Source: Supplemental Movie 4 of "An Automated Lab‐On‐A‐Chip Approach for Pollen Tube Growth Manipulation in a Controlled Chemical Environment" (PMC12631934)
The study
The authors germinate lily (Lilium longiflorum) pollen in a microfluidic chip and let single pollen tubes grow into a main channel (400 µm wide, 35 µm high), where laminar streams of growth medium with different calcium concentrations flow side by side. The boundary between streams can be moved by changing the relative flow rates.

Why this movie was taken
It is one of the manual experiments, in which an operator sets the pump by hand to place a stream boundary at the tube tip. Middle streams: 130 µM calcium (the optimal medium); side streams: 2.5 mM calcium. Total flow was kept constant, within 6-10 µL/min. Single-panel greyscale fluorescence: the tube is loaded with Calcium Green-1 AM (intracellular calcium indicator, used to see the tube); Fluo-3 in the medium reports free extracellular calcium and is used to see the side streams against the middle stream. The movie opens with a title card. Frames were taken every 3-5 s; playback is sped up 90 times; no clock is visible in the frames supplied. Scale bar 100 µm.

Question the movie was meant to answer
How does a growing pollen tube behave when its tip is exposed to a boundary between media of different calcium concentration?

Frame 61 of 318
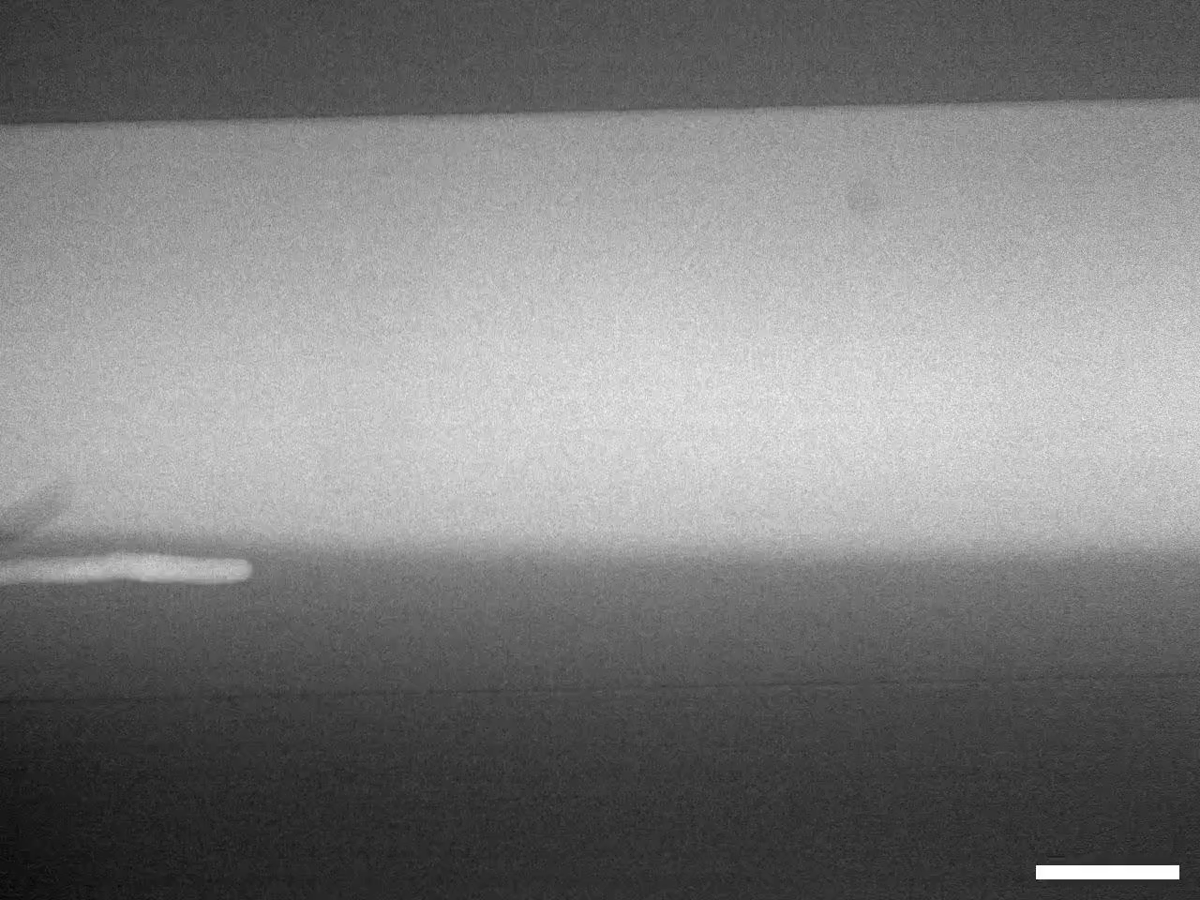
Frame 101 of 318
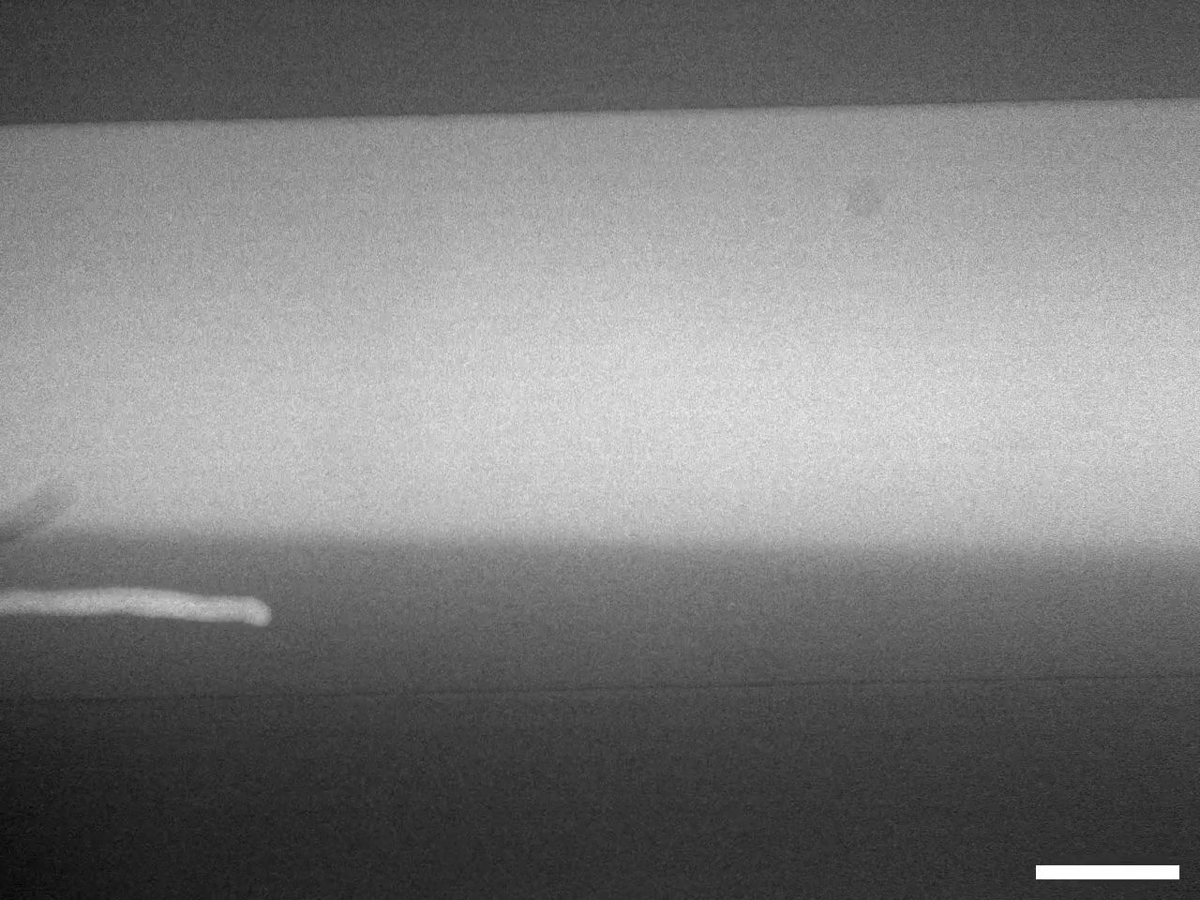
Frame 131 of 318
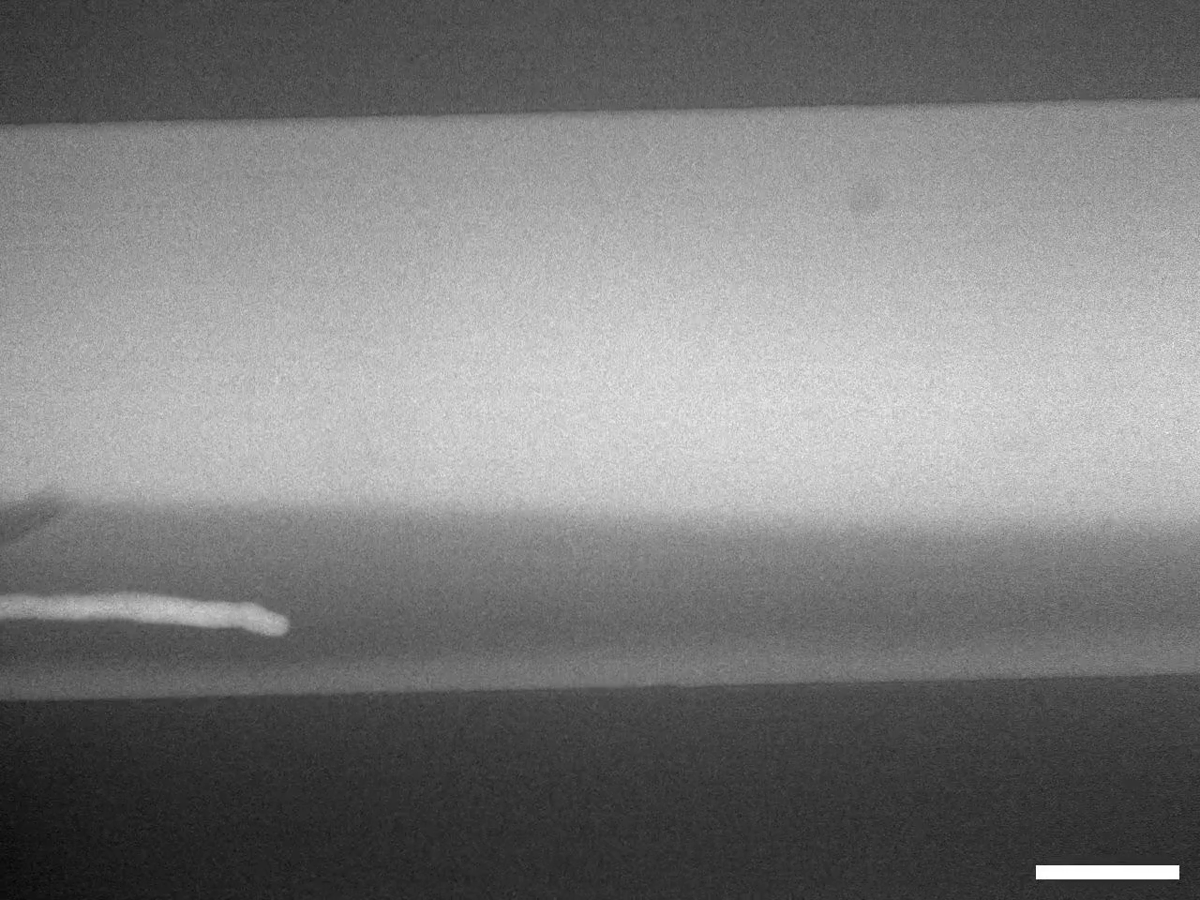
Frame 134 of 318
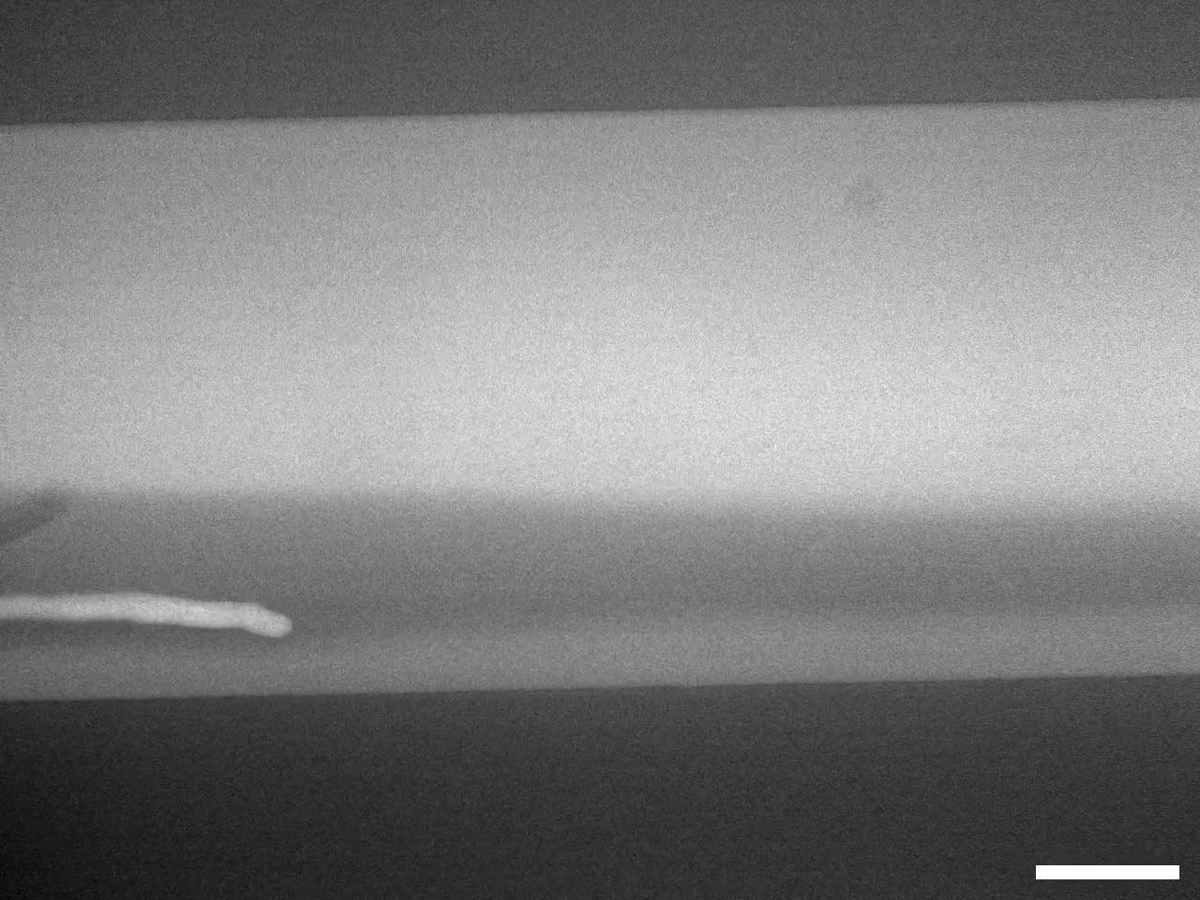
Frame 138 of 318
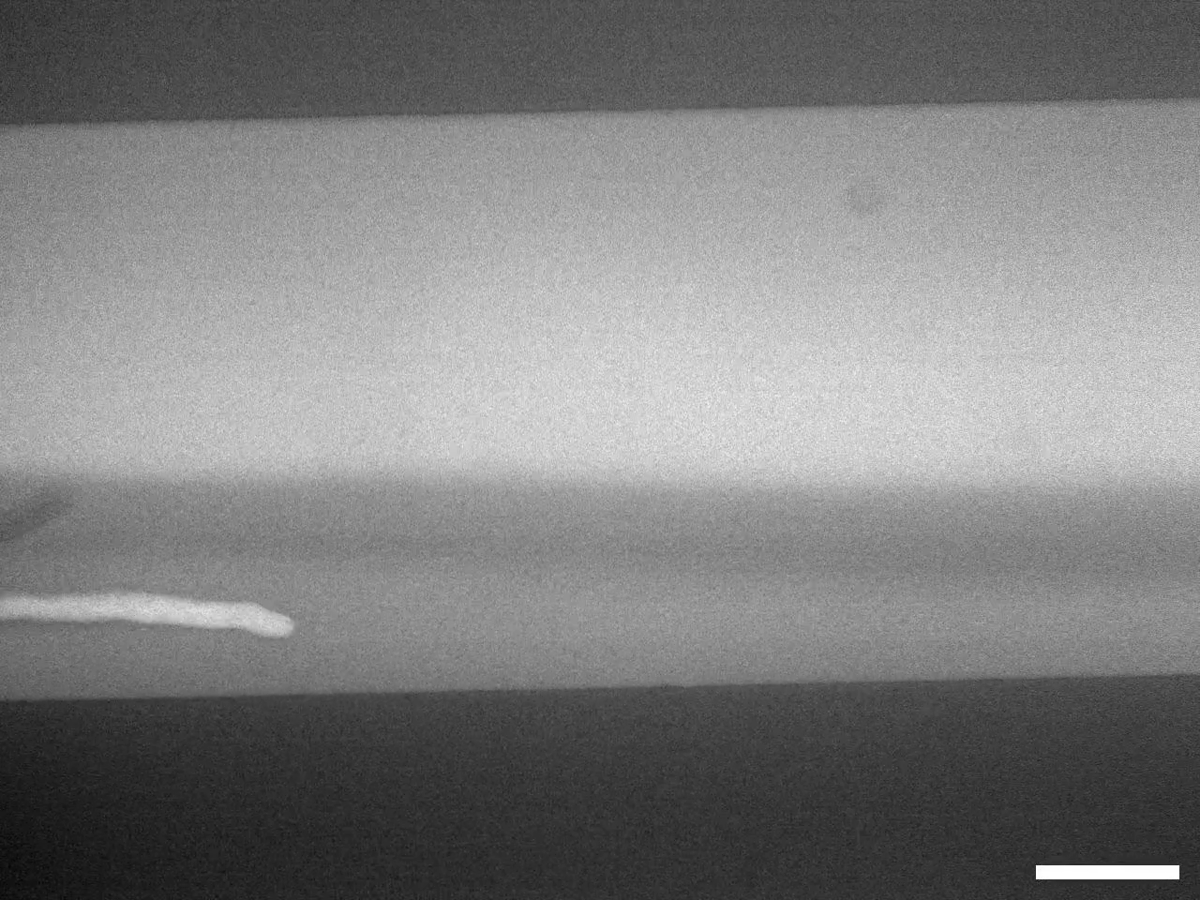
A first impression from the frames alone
The Fluo-3 edge may understate how far the calcium gradient reaches, so the first turn may not be gradient-free. In the frames, the first hook forms after the tip has left the visible Fluo-3 edge, which makes the turn look late or unrelated to calcium. Fluo-3 binds calcium with sub-micromolar affinity (established), so both 130 µM and 2.5 mM should saturate it. Unless the dye is present equally in all streams, stream contrast then mostly reports where dye is, not how much calcium there is. Calcium ions also diffuse faster than the larger dye. From the stated concentrations, about 5% admixture of the side stream would add about 120 µM and nearly double calcium at the tip, while giving only a faint dye signal. Inference: at frames 73-101 the tip could still have felt a substantial fold difference across its dome, making the first bend a more direct response than the notes allow. The same argument would change the dose assigned to every later 'edge' position.

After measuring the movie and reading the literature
Glowing edge shows dye, not calcium reach
In this movie of one pollen tube the bright boundary marks where dye was added, and modelling suggests calcium reached far enough beyond it to touch the tip when its first bend began, but hardly at all later in the bend.

What cannot be shown comes first: no calcium was measured here, the evidence is one tube and one turn, and cause is untested.

A lily pollen tube bends away from a calcium-rich stream. The first reader noted that the bend appears after the tip leaves the bright edge and proposed that the edge is a dye edge, with calcium reaching further.

The sequence is real. Tip-edge distance rises from 20 um at frame 61 to 35-37 um by 67-76 and 57 um at 100. Much of this is passive: the whole tube shifts about 14 um, then 10 um more. Heading of new growth relative to the shank reaches 21-29 degrees by about frame 81, dips at 91, peaks again near 101 and relaxes. The authors' plot S13e also peaks near 28 degrees and relaxes.

The dye argument holds. Middle medium against the lower wall makes a step of about 2 counts, dyed medium 43. Three of four other movies are consistent; in the fourth the edges were too faint. The authors' calibration differs little between 0.13 and 2.5 mM, so contrast means dye presence. The reader's saturation premise is too strong for this medium, but the conclusion stands.

Calcium reach is modelled. From a dye sigma of about 8.6 um, calcium sigma is 12-18 um, giving near/far ratios of 2.3-2.7 at frames 61-65, 1.2-1.9 at 73-82, 1.03-1.37 at 83-90 and 1.00-1.14 at 91-101. Diffusion coefficients of dye are assumed, tube depth is unknown, and the tube is left out of the flow. The paper's own 20 mM simulation loses the flank difference by about 30-40 um.

So the reader is probably right that the turn was not gradient-free when it began, and probably wrong that a substantial difference lasted to frame 101. My earlier statement that most of the bend formed later is withdrawn; it confused sideways offset with heading.

Evidence is mixed on whether turns outlast contact. Movie 3 bends from 23 to 2 degrees at 57-97 um from an edge of sigma 2.5-4.4 um, and Movie 5 goes from 21 to 47 degrees at 50 to 90 um, on three usable frames. Movie 7 turns from 8 to 19 degrees at 18-34 um and on to 35 at 33-47 um. Earlier exposure is unknown in Movie 3, and jolting of the tube in Movies 3 and 4 leaves a mechanical contribution open, although the paper saw none of five tubes turn with flow changes alone.

The dye-surrogate caveat is ordinary, and the paper already models calcium separately. What is added is a direct check and a dose estimate for this one turn.

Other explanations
1. Direct response to a calcium difference persisting through f101. For: heading relaxes once modelled calcium is flat (f106 on), worst-case ratio still 1.14 at f91-101. Against: central ratios 1.00-1.05 there. About 0.2.
2. Mechanical or flow cause. For: the whole tube jolts about 14 then 10 um just before and during the turn, the f91 dip follows the second jolt, and Movie 3's tip also shifts and turns towards the flow axis. Against: Movie 4's bend is away from the flow axis and persists as a kink; the paper saw 0 of 5 tubes turn when flow ratios changed without a calcium gradient. About 0.2.
3. Calcium-independent wandering: paper's gradient-free controls show 0 of 14 turning (5+5+4). About 0.05.
4. Dye equal in all streams and reporting calcium: excluded by the wall step with S14.
5. Contact-triggered turn carried on after the gradient faded: see novel case; overlaps the best explanation.

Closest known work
Nearest: PMC12631934 (source, opened): same movie; calcium modelled separately, with dependence on tip-edge distance. Left as new: the wall-step proof that contrast is dye presence, and per-frame flank estimates against turn timing.
PMC3567097 (opened, passages): high-affinity calcium dyes saturate (fluo-4 Kd 0.45 uM); same principle, different dye and cells.
PMC7181174 (listing only): low-affinity Mag-Fluo-4 for 0.1-1 mM calcium.
PMC6404937, PMC9037660 (listing only): pollen-tube chemotropism chips with attractants, not calcium avoidance.
The searches listed no paper on this exact point; they cover titles and abstracts only.

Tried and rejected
My first-draft claim that about 70% of the bend came after f81 is withdrawn: it used lateral offset, not heading. Steepest-gradient edge finder was noisy, replaced by erfc fit. Premise that sub-micromolar Kd alone saturates the dye: too strong in this medium. Near-wall diffusion as rescue: too small. Glow below the edge as residual dye: continuous across the wall, so glare. Movie 5 tracking failed in most frames: a check usable for distance only at f61, 181, 351; a check gave angles at f61, 81, 121, 141, 181, 201 (10 to 22 deg) but edge fits failed and other frames locked onto the upper stream. Movie 6 interface: not detected.

